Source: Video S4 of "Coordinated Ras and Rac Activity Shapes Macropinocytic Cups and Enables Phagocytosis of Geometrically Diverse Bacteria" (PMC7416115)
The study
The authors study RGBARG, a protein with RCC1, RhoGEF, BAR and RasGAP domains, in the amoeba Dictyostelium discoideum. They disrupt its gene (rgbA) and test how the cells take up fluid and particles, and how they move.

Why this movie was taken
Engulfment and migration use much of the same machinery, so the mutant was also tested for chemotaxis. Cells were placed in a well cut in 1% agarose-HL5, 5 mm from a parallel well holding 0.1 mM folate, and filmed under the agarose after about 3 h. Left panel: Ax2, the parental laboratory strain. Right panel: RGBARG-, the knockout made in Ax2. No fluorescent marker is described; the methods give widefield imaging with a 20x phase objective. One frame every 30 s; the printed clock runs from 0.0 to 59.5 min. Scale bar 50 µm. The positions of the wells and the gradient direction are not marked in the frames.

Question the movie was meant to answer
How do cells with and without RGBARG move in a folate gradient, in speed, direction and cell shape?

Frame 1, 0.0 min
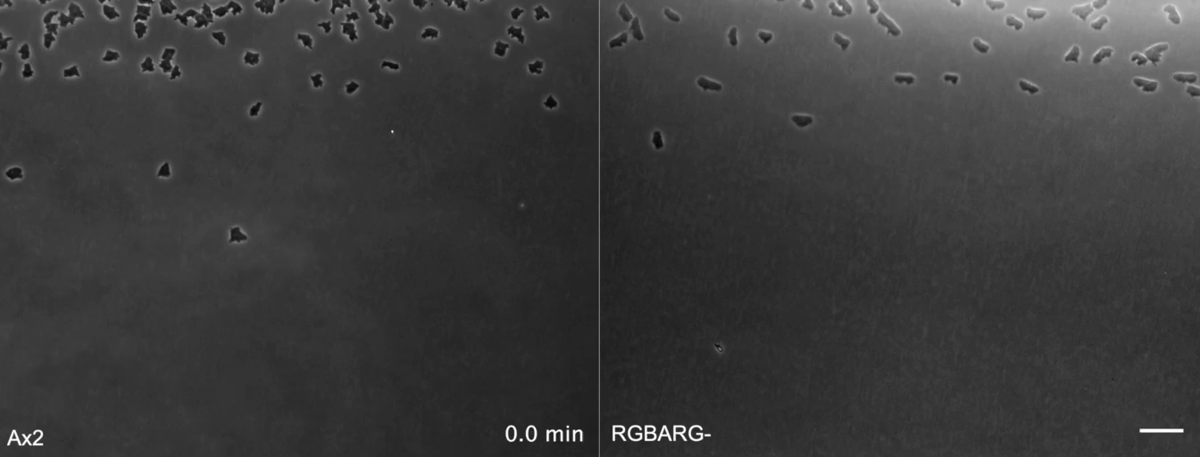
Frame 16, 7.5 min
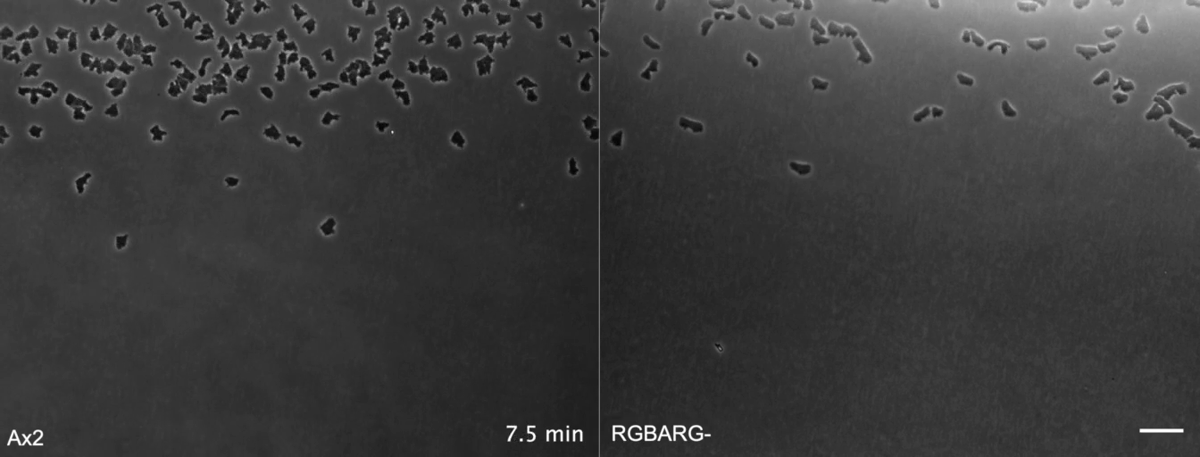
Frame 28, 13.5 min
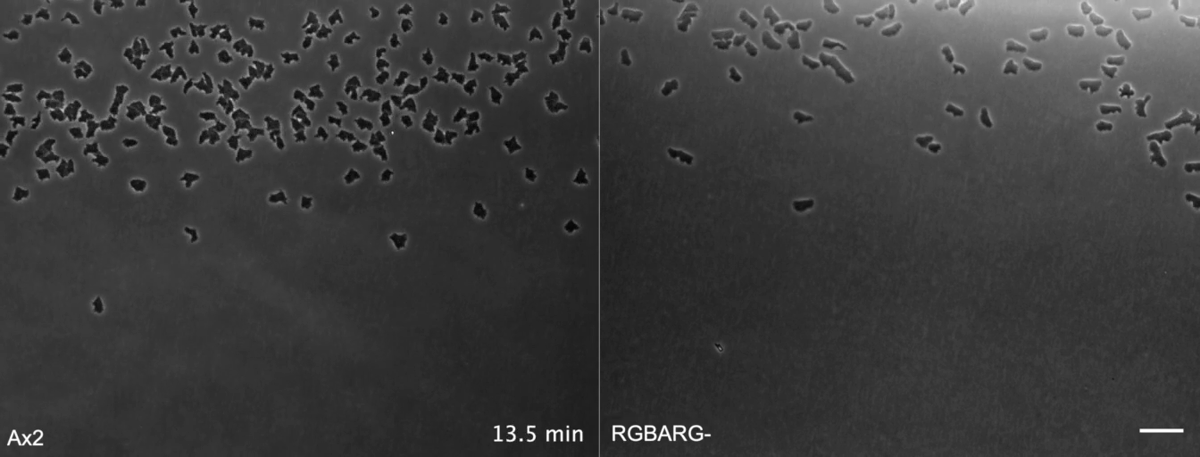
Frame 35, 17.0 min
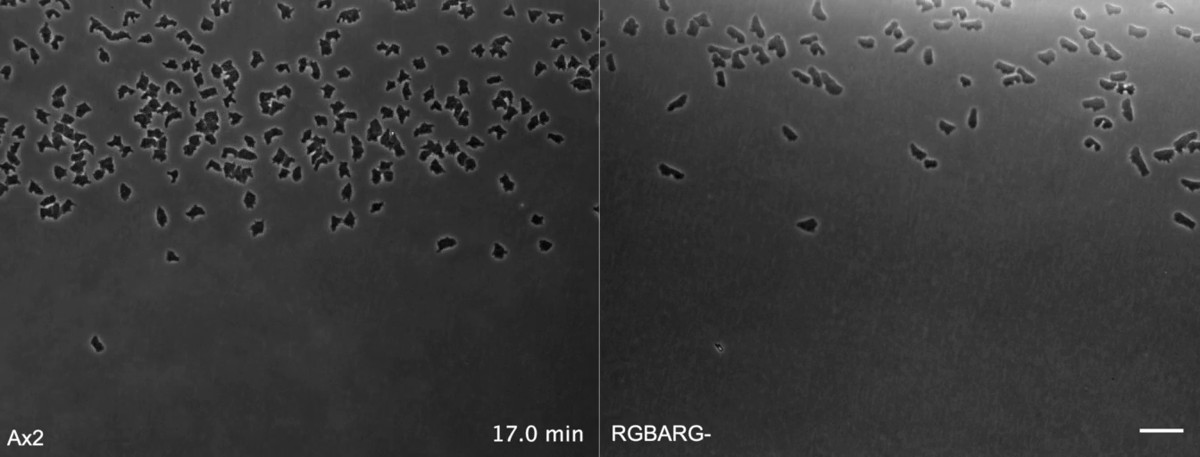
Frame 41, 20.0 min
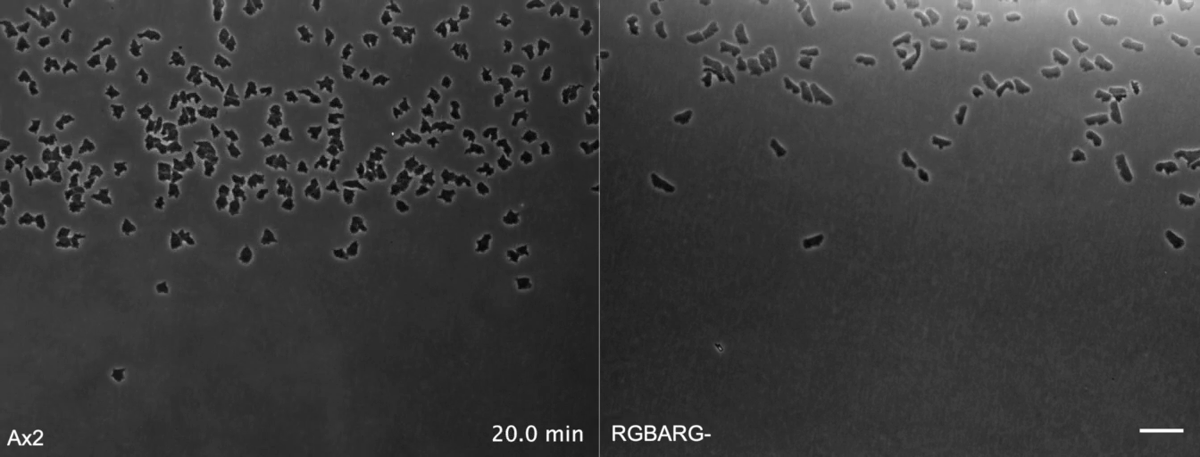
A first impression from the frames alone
The mutant's heading is locked to the tilt of its bar: it moves at right angles to its long axis and steers by swinging the whole front. Seen: mutant bars advance flank first. The notes' tracks put the long axis at a median 81° to motion, turning about 6° per minute against 39° for elongated Ax2 cells. Oppositely tilted cells drift to opposite sides, and upright bars slip sideways with almost no gain. Known: raised Ras activity can make Dictyostelium fan-shaped. Inference: without RGBARG, one wide self-sustaining Ras/Rac domain replaces small competing protrusions, so folate must rotate an entire front rather than pick a winner. This is a change in how the cell steers, beyond slower movement.

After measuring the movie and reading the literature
Mutant amoebae crawl broadside, but steering unproven
In one movie, most amoebae lacking RGBARG (179 of 195 tracks of elongated cells) crawl sideways-on at the same speed whichever way they are tilted, a known "keratocyte-like" way of moving, but the movie does not show that the tilt comes first and steers the cell.

The steering claim comes first, because its key test went against it. If the bar's tilt steers the mutant, the axis should turn before the heading. It does not: heading comes out about one 30-second frame ahead, with a method that recovered known leads in simulated cells. That lead is itself weak. Only 54% of 71 tracks agree, and each half of the movie alone is compatible with zero. Heading and axis turn together within about a minute. The gradient is unmarked and the mutant crowd drifts 31° left, so folate rotating a whole front cannot be tested here. Reporters in moving bars and domain-dead rescues are not available in these movies.

The broadside motion itself is real. Among elongated cells, the long axis lay more than 60° from movement in 179 of 195 mutant track fragments and 8 of 72 Ax2 fragments. Pooled medians are 82° and 37°; pairing each mutant's movement with another mutant's axis gives 55°. Crowding does not explain it (82° against 30° in isolated cells), nor does brightness (81-83° in every image band) or drift. The mutant axis turns about 4°/min net, while the Ax2 axis is nearly randomised in two minutes. All 29 tracks with both flat and steep episodes kept steep speed within 25% of flat, so steep bars slide sideways with little gain.

Against a strict lock, 16 elongated mutant tracks did not fit, and in Video S5 only one of two elongated mutants moved flank first (82° and 16°). Other S5 mutants pull from both ends. The result rests on one field per strain.

The cause is untested. The paper's Ax2-derived mutant has more Ras and PIP3 patches as well as larger ones, mostly in cells that are not chemotaxing, and patches often split. That does not favour one wide domain. Large turns were few: 11 of 19 dipped to a compact shape, 8 were smooth.

The paper reports half speed and a broad persistent edge and plots tracks, speed and chemotactic index with rescue in Fig S1; Fig 2 has no migration panel. I found no axis-to-motion measurement. The nearest paper opened shows gmfA-null cells moving along their short axis; loss of another RasGAP, NF1, gives fans elongated across their motion. What is left as new is this mutant's numbers and its tilt-independent speed. It is a well-measured new case of keratocyte-like migration, not a proven new way to steer.

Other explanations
1. Crowding makes the angle: rejected; isolated mutants 82°, isolated Ax2 30.5°. Probability 0.03.
2. Segmentation, illumination or drift artefact: rejected; debris fixed, shuffle 55°, same angle in bright and dark bands. Probability 0.01. A field or plate difference between the single mutant and Ax2 fields remains untested: 0.06. Fig S1C-E rescue argues against it for speed and tracks only.
3. Axis tilt causes heading, folate rotating a whole front: no axis-first lag. Left-pointing normals turn further left (-1.3°/min at -30 to -60°, -3.1 at -90 to -120° from image-down), away from image-down; right-pointing ones show no significant turn. The true gradient direction is unknown. Probability 0.1.
4. Big turns by loss and rebuilding of the bar: 19 turns above 50° on 13 tracks in 3,947 track-min; 11 of 19 (58%) dip below AR 1.5 against 27% of all windows; 8 of 19 (42%) are smooth swings. Both routes occur. That rebuilding is a frequent route: 0.6.
5. Slow speed alone: it does not explain the axis-to-motion angle. Probability 0.03.

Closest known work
Nearest, PMC8727941 (opened passages): gmfA-null Ax2 Dictyostelium "migrated in the direction of their short axis with a fan-like shape", one broader persistent pseudopod, higher persistence, chemotaxis comparable. Same geometry; differs in gene (Arp2/3 regulator), normal speed, cAMP.
PMC9563996 (opened passages): NF1 RasGAP knockout in DdB, fans "elongated perpendicular to their direction of motion", reversible switching; cites amiB-null and Ras/Rap-induced fans. Same geometry and class of gene; differs in developed cells and no folate.
PMC9745196 (opened passages): RasGAP C2GAP2 loss raises Ras and impairs folate chemotaxis; no bar geometry in the passages read.
PMC6396918 (opened passages): turning fish keratocytes reorient velocity before traction dipoles; like my weak lead, but forces, not shape.
PMC12088397 and PMC2581918, opened passages: pseudopod-competition model; shape patterns of spontaneous movement.
PMC5839343: not available.
Left as new: the numbers for RGBARG- in a folate gradient, and speed that does not depend on tilt.

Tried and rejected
Level cross-correlation of heading and axis peaked with heading 2-3 frames early; the change-on-change version had no asymmetry. Correlation of offset with future (0.47) but not past (-0.17) axis rotation is biased by shared noise in the axis angle and set aside. First segmentation at -15% missed cells on the bright background; rerun at -11%. Two S5 mutant segmentations failed; a third worked for three free tracks. Chemotactic index against image-down is not trusted: the gradient is unmarked and the mutant crowd moves 31° left of image-down.

